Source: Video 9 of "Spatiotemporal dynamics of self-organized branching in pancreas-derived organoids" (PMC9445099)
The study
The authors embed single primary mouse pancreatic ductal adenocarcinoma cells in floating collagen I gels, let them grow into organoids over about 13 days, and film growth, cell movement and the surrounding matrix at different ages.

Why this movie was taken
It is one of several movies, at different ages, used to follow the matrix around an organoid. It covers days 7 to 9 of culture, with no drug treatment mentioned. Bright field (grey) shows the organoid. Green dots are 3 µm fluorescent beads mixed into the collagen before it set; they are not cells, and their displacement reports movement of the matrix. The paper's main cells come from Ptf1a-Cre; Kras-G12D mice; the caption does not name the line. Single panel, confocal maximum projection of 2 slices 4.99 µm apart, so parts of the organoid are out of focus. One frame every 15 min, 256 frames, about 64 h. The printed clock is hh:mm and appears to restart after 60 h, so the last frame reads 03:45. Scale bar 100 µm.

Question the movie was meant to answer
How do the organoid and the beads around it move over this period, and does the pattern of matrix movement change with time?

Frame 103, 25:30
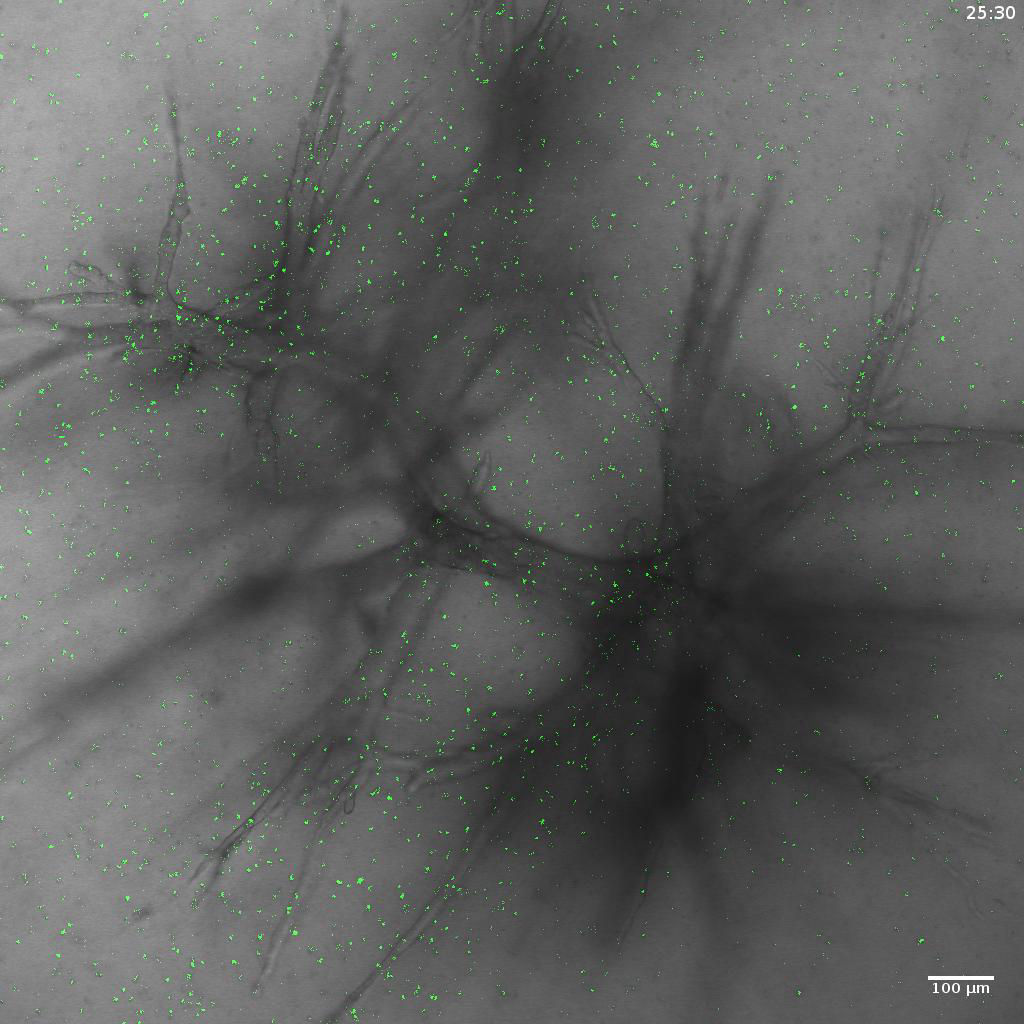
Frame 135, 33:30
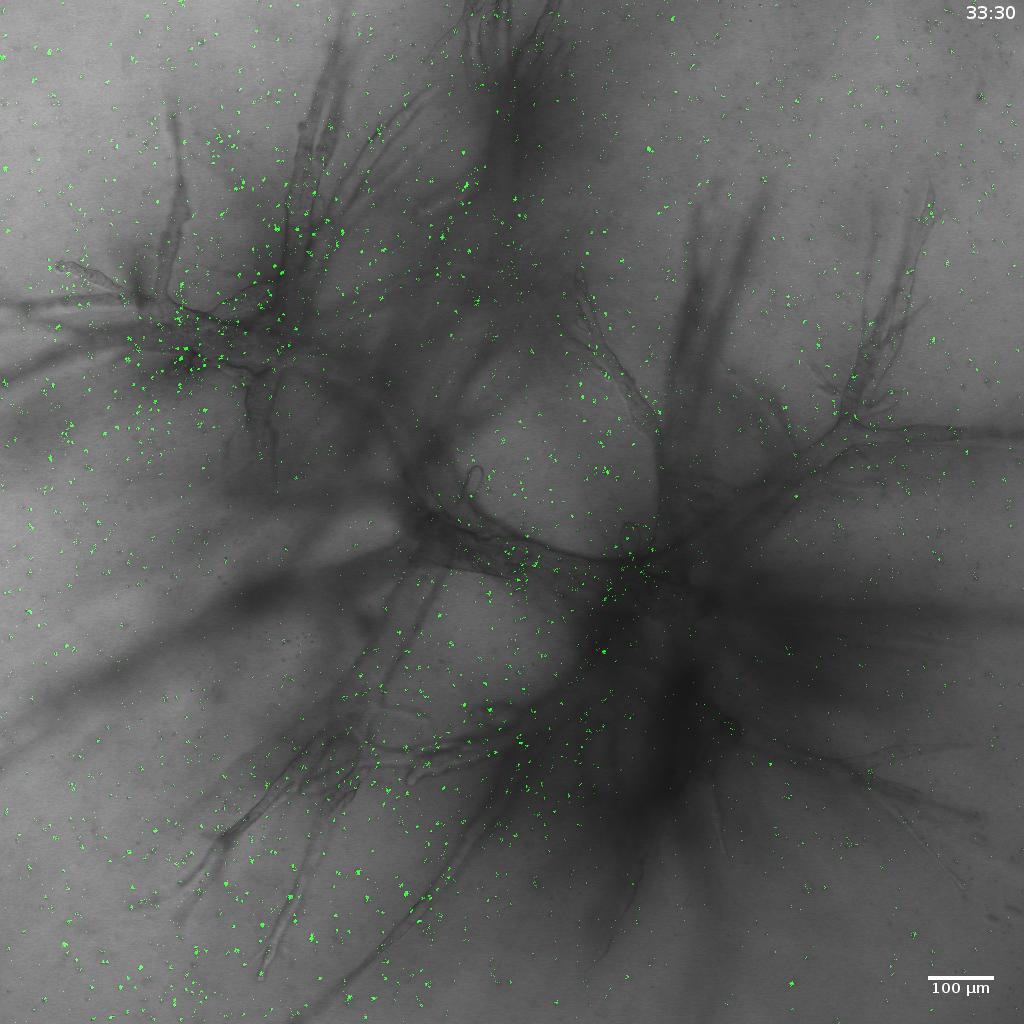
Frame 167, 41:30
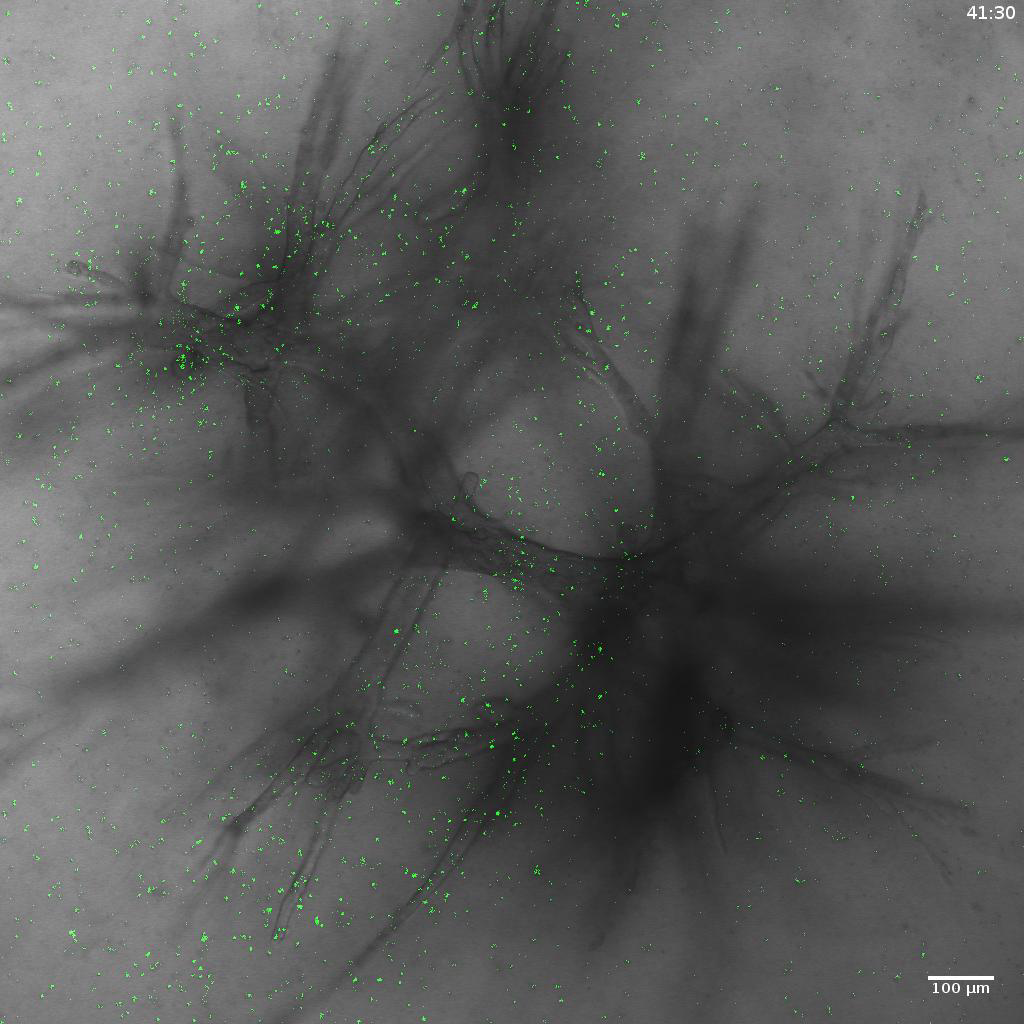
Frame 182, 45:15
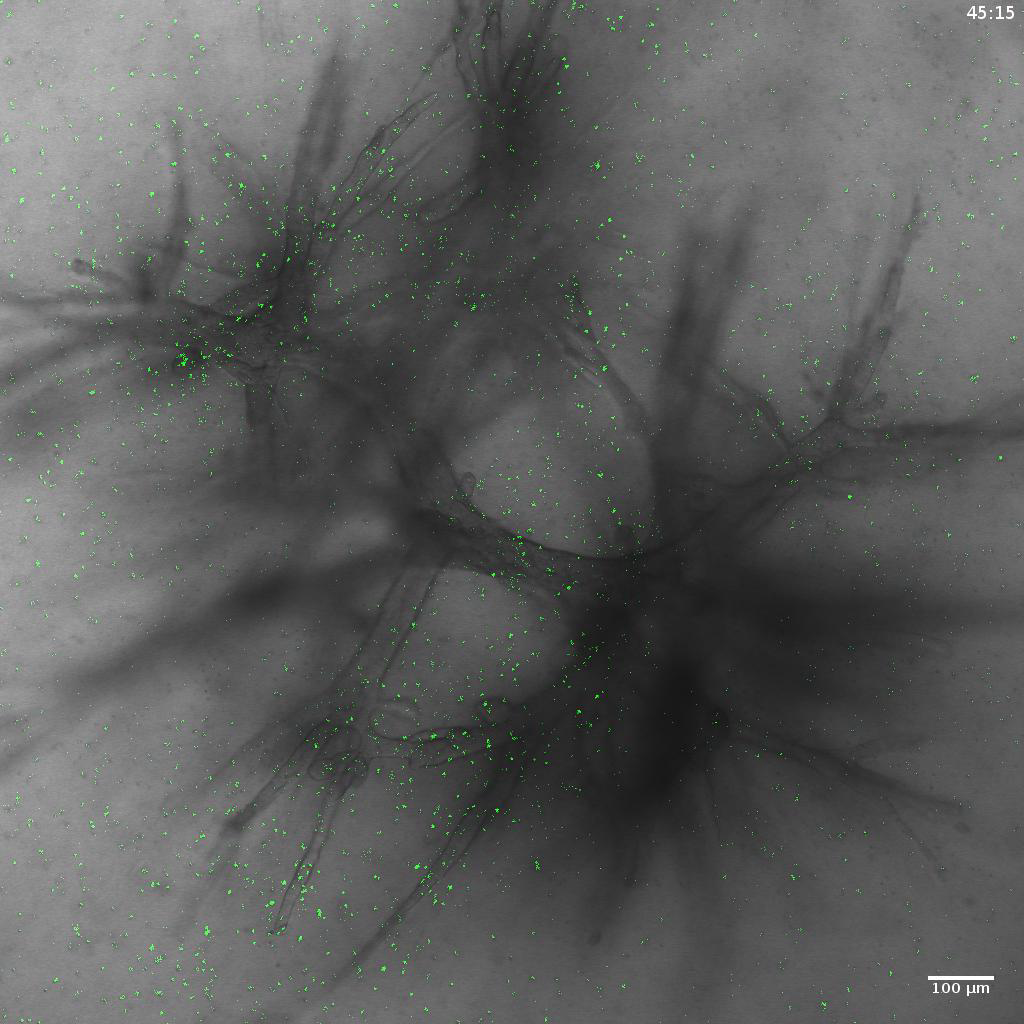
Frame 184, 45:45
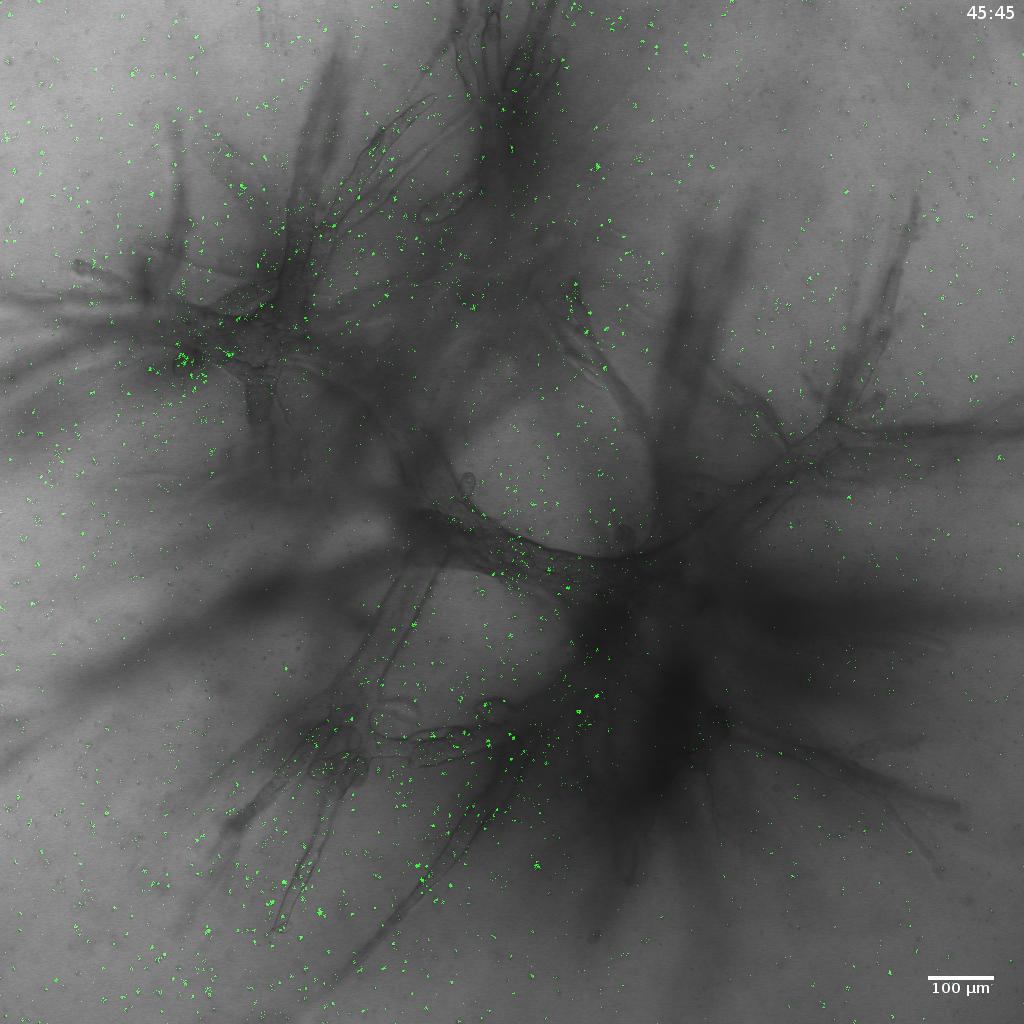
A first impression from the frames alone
Branches may thicken by parallel strands zipping together rather than by each strand growing wider. Frames: several arms that end as solid bodies began as two or more thin, nearly parallel strands with grey gel between them. The trunk was two strands. The far upright arm was a strand pair and ends as one cone. The arm fanning from the lower flank of the core is several fine lines at about 27:00-41:00 and one dense arm by about 51:00. The branch below the node shows two edges with a lighter interior that darkens late. The notes attribute thickening mainly to cells gathering behind stalled tips. Inference: contraction could bring neighbouring strands together until they adhere, so much of the thickening would be coalescence without new cells. This would link gel contraction directly to the change of shape. Growth, cell inflow and blur could give a similar look.

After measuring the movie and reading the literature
Strands close together in only one arm
Of four places in this tumour organoid where thin strands were thought to zip into thicker branches, only one clearly shows two strands drawing closer, along part of their length, and that arm becomes denser but not wider.

The first reader proposed that branches thicken because parallel strands zip together, pulled by gel contraction, with little need for new cells. Four sites were named. Strands clearly approach at one. Cell counts, membrane label, depth and myosin inhibition, which the claim needs, are not available for this movie.

The branch below the network node is best read as one branch. Its dark edges stay about 50-59 µm apart and narrow by 10-15%, so it does not thicken. At one position beads are about fifteen times rarer between the edges than outside in frames 50-99, as expected if cells fill the middle; a second position does not show this early but does later. Video 4 is a useful comparison: branches that nuclei show to be single also look like two edges round a bright centre. In Video 11 a lone branch looks thicker as its tip rounds; neither was measured.

The trunk is unclear. Its lines move from 45 to 37 px apart at one position up to frame 126 and then apart again, and from 39 to 49 px at another. Its interior is rich in beads early, so gel between strands cannot be excluded there. The flank arm was only viewed: a slit fills, one twig fades and another stays separate.

The far upright arm is the exception. Two sharp strands lie about 27 µm apart at frame 96 and about 13 µm at frame 201. Approach is seen at four of five positions read. Nearer the base the spacing is constant (a check and offset 15). Blur from about frame 185 affects the smallest spacings, but the approach begins earlier. Even here the outline does not widen. The main strand itself widens from about 16 to 24 µm and darkness rises, which may mean added cells or a focus change. A third strand keeps its distance and fades. Beads over the surrounding area show almost no compression across the arm up to frame 145; strain inside the gap was not measurable.

Video 3 gives at most a hint: a seam between two strands fills, but spacing falls in only one of three columns and saturation rises.

In the parts I read, the paper describes widening and models branches as cylinders; strand merging was not found. Figures 1, 4 and 5 and the supplementary figure pages were not viewed. The nearest opened outside paper, on mammary organoids (PMC8115695), also reports thickening without strand merging.

Conclusion: zipping is not supported as the general way these branches thicken. Partial drawing together of two strands in one arm is seen; whether they join, and why, is untested.

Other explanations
(a) General zipping driven by gel contraction, most thickening without new cells: about 5%. Against: 1 of 4 sites clearly positive, and there the envelope does not widen while darkness rises. Linear bead strain in a large box around the arm is +0.003 to +0.006 per 25 frames in x and -0.010 to +0.005 in y (fr 40-145, n=14-44; later n=6-7, no fit), far below the loss of spacing. This does not test strain inside the gap.

(b) Local coalescence of side strands in the outer part of the far arm: about 50%. For: checks. Against: constant spacing nearer the base (offset 15, y340), weak late fits. Beads in the gap (8.0 v 4.7 outside in fr 50-99) suggest gel, but are a few detections at one spot, perhaps one bead.

(c) Defocus or tilt making two strands overlap in the far arm: about 30%. For: blur from about fr 185, when the smallest spacings are read. Against: spacing already falls while the strands are sharp.

(d) Fading or retraction: fits the left strand of the far arm and the upper flank twig; retraction and loss of focus are not separated.

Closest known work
Nearest opened: PMC9445099 (source), same movie; widening and contraction described, no strand coalescence found. What is left as new is only the partial approach of two strands in one arm.
PMC8115695 (opened, keyword passages): human mammary organoids in floating collagen; branches thicken and round, and thicken with raised cell density when elongation is blocked; no strand merging found.
PMC11269295 (opened, keyword passages): same organoid system; fusion concerns microlumens.
PMC12176653, PMC12366776 (opened, keyword passages): PDAC branched organoids; no branch merging found.
PMC10483614 (not opened, abstract only): cancer cell clusters coalesce in 3D through multicellular outgrowths, proliferation-independent; clusters, not strands of one arm.
PMC10105163 (not opened, abstract only): lists coalescent angiogenesis; distant analogy.

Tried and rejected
First bead-masking script gave no output and was replaced. First bead tracking right of the arm gave too few tracks; repeated with a larger box. Far-arm fits after about frame 200 are degenerate. Offset 15 is confused by side twigs but is reported because it goes against approach; offset 30 was truncated. Flank-arm kymographs crossed background gradients and could not be read. Video 3 nuclear spacing, upper to middle strand: column 125 falls from 10 px (fr 44-56) to 6 px (fr 80) and its seam fills (77-96 to 210); column 115 shows no clear approach (8-13 px) and column 135 stays at 5-8 px. Saturated pixels rise from 0.3% to 3% (fr 20-68) and the columns slide along the branch, so this is suggestive at most.

